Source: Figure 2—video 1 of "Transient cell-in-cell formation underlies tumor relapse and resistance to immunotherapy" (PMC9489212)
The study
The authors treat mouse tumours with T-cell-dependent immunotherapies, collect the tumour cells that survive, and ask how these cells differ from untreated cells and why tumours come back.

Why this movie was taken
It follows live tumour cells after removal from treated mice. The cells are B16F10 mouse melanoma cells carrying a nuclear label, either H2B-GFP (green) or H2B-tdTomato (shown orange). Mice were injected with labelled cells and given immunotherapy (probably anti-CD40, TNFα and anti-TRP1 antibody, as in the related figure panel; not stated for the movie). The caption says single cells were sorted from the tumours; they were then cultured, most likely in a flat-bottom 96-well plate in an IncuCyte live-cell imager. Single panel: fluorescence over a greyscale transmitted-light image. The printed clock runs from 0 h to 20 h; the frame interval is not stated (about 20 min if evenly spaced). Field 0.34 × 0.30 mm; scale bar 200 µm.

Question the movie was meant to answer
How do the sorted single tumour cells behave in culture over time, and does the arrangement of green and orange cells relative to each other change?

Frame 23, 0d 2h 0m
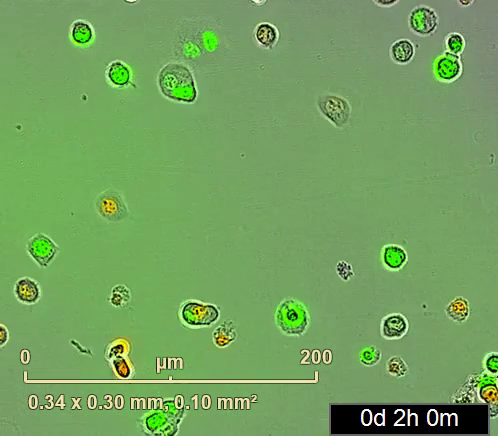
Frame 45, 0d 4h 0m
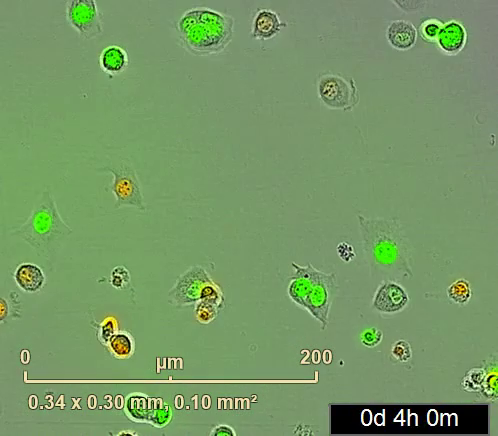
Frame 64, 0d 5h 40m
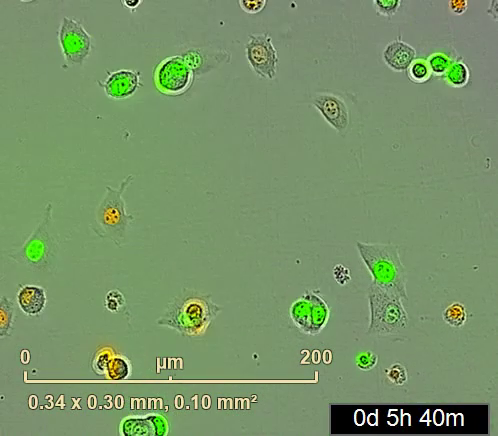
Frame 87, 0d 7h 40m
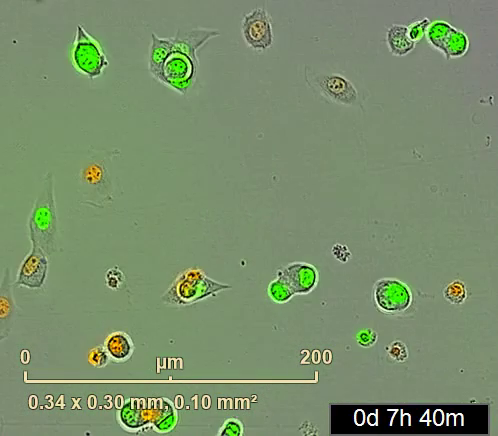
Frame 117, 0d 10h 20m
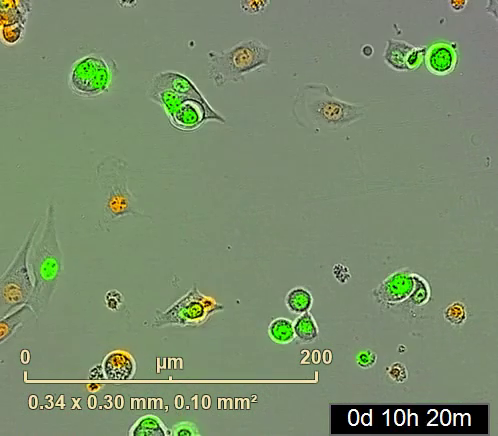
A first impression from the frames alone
The same two living cells join, separate and re-join, ending in a sphere with tdTomato pressed against a GFP crescent. Seen: the pair shares an outline at 1–2 h, splits by 2 h 40 min, overlaps from about 4 h, has tdTomato outside at 12 h 40 min, compacts from 14 h 20 min, and shows a sharply rimmed tdTomato cell beside a GFP crescent at 18 h 20 min. No nucleus takes on both labels. Established: known cell-in-cell events often end with inner-cell death, although live release and inner division occur. Inference: a reversible cell-in-cell state between viable survivors, which could shelter the inner cell from T cells. Stacking is not excluded.

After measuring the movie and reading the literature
Two melanoma cells merge, part and merge again
One green and one orange melanoma cell from a treated mouse tumour share an outline, come apart and end as one rounded body over 20 hours, which fits the reversible cell-in-cell behaviour the paper already describes, although this flat image cannot prove that one cell is inside the other.

The test that would settle the biology, depth sections with a different membrane label on each cell, cannot be run on this movie. What can be checked is the order of events in one pair. One of three two-colour contacts examined in the field joins, parts and rejoins; the other two show no such cycle. One bright-green/dim-green pair does something similar.

The movie has about one new image every 20 minutes. A green and an orange cell start as separate spheres, share a smooth outline at frames 12-27, and are two bodies again at frames 30-34. A line between their nuclei confirms this parting: a bright gap at frames 1, 4, 30 and 34, none at 12-19. The second parting, at 12-14 hours, is weaker. The gap comes and goes, the cells stay in contact, and the same measure gives false gaps later. From about frame 177 the pair is a rounded body with a green crescent.

Several results go against enclosure throughout. The first joined outline is 609-646 pixels against 578 apart, as expected for two adhering cells. Between 4 and 12 hours the orange cell looks as if it lies on the flat green one. A dying orange fragment is attached from about 4 hours, and labels overlap, so separate labelling cannot be read then. The late body is too large for a volume test. Two orange bodies appear from frame 214, but total orange signal is flat, so division is unproven.

For the last phase, enclosure is plausible by analogy. Figure 2K shows the same appearance in tumour-sorted cells, and Figure 5-video 1 shows an outer nucleus squeezed beside a membrane-bounded inner cell. Figures 3B and 6A show separate membranes. Similar cycles appear in two of five other movies, one group each, with contact or identity uncertain.

The paper already says that cells in this movie cluster into cell-in-cell formations, that HT29 cells 'constantly form and disseminate', that the state is reversible and that inner cells resist T cells. Reversible entry and exit is also published for another cell pair in PMC8885815, and live exit in PMC5624876. All that remains is one followed pair with a repeat cycle. Cause and shelter from T cells are untested here.

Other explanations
1. Adhesion and compaction without enclosure (about 30%). For: conserved area in the first phase; contact may never be lost after frame 34. Against: final crescent and rim. It is the better reading of frames 12-27.
2. Stacking (about 8% for the final body; the likeliest reading of 4-12 h). For: bright halo round the orange cell over a flat green cell, yellow overlap. Against, at the end: nuclei side by side in one plane.
3. Cell fusion (about 2%). Against: nuclei keep separate labels after contact; the paper reports no double-coloured cells and no cytosol mixing.
4. Artefact of repeated frames, drift or mistaken identity: not favoured; identity across 20-min gaps rests on colour and position.

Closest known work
PMC9489212 (source, opened): nearest; same movie, reversible and protective; no single pair followed through a repeat cycle in the passages read.
PMC8885815 (opened): transient, reversible, ROCK-dependent cell-in-cell state between RPE1 and MDA-MB-231 cells, entry and exit imaged; two cell types, and reporter-gene transfer, which is not seen here.
PMC5624876 (opened): MCF7 time-lapse, inner cell left in 4 of 13 and was degraded in 9 of 13; re-entry not noted.
PMC9102690 (review, opened): cites Overholtzer et al., 12-18% of inner cells released, 0.8-9% divide inside.
PMC4091095 (search result only): entotic invasion driven by LPAR2.
Left as new: a repeat cycle in one followed pair, n = 1.

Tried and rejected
Repeated frames or drift as cause: not supported. Colour segmentation at 4-12 h: fails where labels overlap, so not used. Line profile as a test of parting: works on frames 1, 4 versus 12-19, but gives a false gap at 162 and 169. Volume test: not usable; late body 23-24 µm against 16.7 µm expected from the two starting cells, with debris. Division of the orange cell at frames 207-218: unresolved. Another orange cell in the upper group goes from one nucleus to two at about frame 188, so division occurs in this field, but that does not settle it here.

